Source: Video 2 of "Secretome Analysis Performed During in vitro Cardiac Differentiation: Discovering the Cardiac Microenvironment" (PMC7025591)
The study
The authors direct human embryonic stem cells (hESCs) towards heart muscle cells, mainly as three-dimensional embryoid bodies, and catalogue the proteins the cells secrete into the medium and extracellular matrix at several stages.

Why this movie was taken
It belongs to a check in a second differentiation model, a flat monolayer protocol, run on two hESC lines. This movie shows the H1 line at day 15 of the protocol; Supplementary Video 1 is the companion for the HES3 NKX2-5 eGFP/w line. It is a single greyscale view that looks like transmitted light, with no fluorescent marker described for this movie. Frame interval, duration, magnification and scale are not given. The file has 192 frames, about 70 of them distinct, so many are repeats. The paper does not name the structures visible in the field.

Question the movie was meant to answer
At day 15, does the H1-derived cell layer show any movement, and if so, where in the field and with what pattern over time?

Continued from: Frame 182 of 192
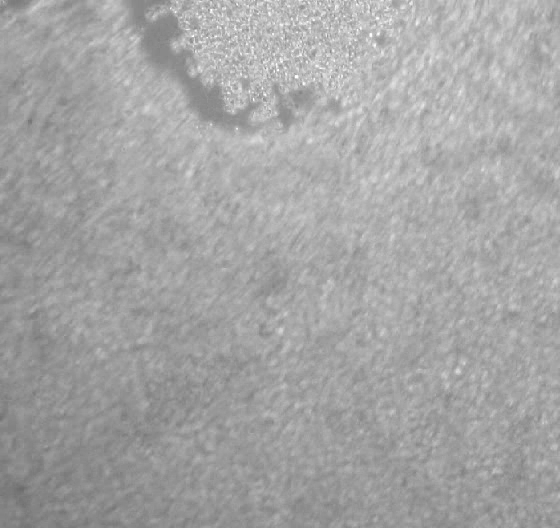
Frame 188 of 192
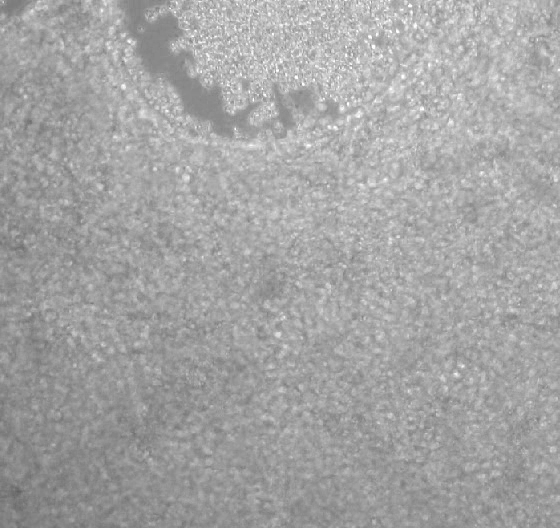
The sheet is settling out of its fifth contraction, with most of the recoil over. The oblique smearing is gone by the first new view, and a bright cell cluster near the rim then creeps only slightly farther from the granular patch, with about 6% of the peak displacement left. This deceleration again fits falling crossbridge force, followed by viscoelastic settling of matrix and cell attachments. The gap is close to its resting outline, with no new tear, although the former mid-gap clump has been left another small step closer to the patch.

Cell texture sharpens in two stages, first as streaks vanish and then as fine grain and the fringe cells clear. The sheet is still creeping between them, so leftover motion within each exposure is enough to explain the softness, and no change in height is needed.

Across five beats, nearly the whole dense layer moves rhythmically, about every 37 to 38 frames, first away from the patch and then strongly over the gap, while the patch is only tugged. Coupled, spontaneously paced cardiomyocytes are the likeliest cause; movement alone cannot show which cells contract or where pacing starts.

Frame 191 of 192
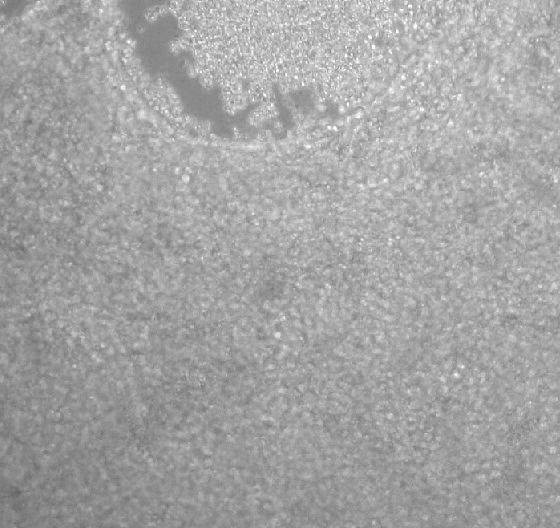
The sheet is in the slow tail of its fifth beat, close to rest but not yet there. Between the last two distinct views, bright cells near the rim and the fringe beside the gap drift a little farther from the granular patch, while the patch's own lobes hold their positions. About 4% of the peak displacement remains, the same as at this stage of earlier beats, so viscoelastic settling, or the last fading of crossbridge force, is still going on. Cell texture and the patch's grains stay as sharp as before or slightly sharper, which fits a layer that is slowing down.

The gap keeps nearly its resting outline, so no lasting shortening of the sheet is evident, though some constant resting tension could remain unseen.

The movie ends before full rest, and the previous spacing would put the next strong streaking near frame 213, beyond the recording. Pacemaker cells are probably drifting toward threshold meanwhile, but this interval shows only slow mechanical recovery and adds no further test of the rhythm.

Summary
The H1-derived sheet behaves as a mechanically coupled, spontaneously beating tissue; the authors' own legend calls it a beating monolayer. Five beats begin at about frames 22, 61, 98, 136 and 173. Each has two opposite strokes. The dense layer is first pulled away from the granular patch, widening the gap by almost half. It then swings back by about a gap's width in one exposure (25, 64, 102, 139, 176), covering most of the gap. It turns and recoils fast (29, 67, 104, 142, 179), has recovered about four fifths by 31, 71, 108, 145 and 182, and creeps on until nearly 30 frames after onset before a short true rest. At the peak, tissue across the view is shortened by roughly 4 to 5% along the main direction of travel. The patch shifts by only about a twentieth to a tenth as much.

The likeliest cause is known cardiomyocyte physiology: pacemaker cells reach threshold, gap junctions spread excitation, calcium entry and release activate actomyosin, and calcium removal lets stretched matrix and cell attachments restore the layer. None of these molecular steps is visible. The sheet returns to almost the same resting place and its peak excursion stays nearly constant, so neither residual shortening, fatigue nor alternation appears. The movie opens in the tail of an unrecorded beat and ends in the tail of the fifth.

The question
Yes, the layer moves. Nearly the whole dense sheet moves, while the granular patch is only tugged. The beats recur every twelve separate exposures, about 37 to 38 frames.

The movie answers whether and where clearly: compare rest (19, 58, 95, 133, 169) with the outward pull (22, 136), the main stroke (25, 64, 102, 139, 176) and late recoil (31, 71, 108, 145, 182). It answers the pattern well in relative terms: five nearly evenly spaced beats with the same sequence. The missing time scale prevents a rate in beats per minute. Motion supports cardiomyocyte contraction but cannot identify which cells contract, which are carried, or where beats start.

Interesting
1. Every beat starts with a pull in the wrong direction, and the outward and return paths form a loop. I am confident of the movement, unsure of the cause. Muscle on the gap's outer side may shorten first and then be pulled back by later or stronger muscle. In stem-cell-derived heart sheets contraction can start at several sites [PMC7511828], and in hearts with delayed activation the early wall shortens and is then stretched [PMC10716988]. High-speed calcium or voltage imaging with displacement tracking over the whole dish would test it.

2. The granular patch barely follows the sheet. It could be an anchored lower layer, non-muscle cells or dead material. Weak coupling is well supported; identity is unknown. Viability dye, troponin T and vimentin staining, and confocal sectioning would separate these.

3. A clump lying in mid-gap moves toward the patch a small step with every beat and does not return, ending about two cell widths closer (compare 19, 58, 95, 133, 169, 191), while the open gap grows slightly. The sheet itself returns. The stepwise shift is well supported; whether the rim or the fluid pushes it is not known. Longer recording with and without blebbistatin would show whether contraction drives it.

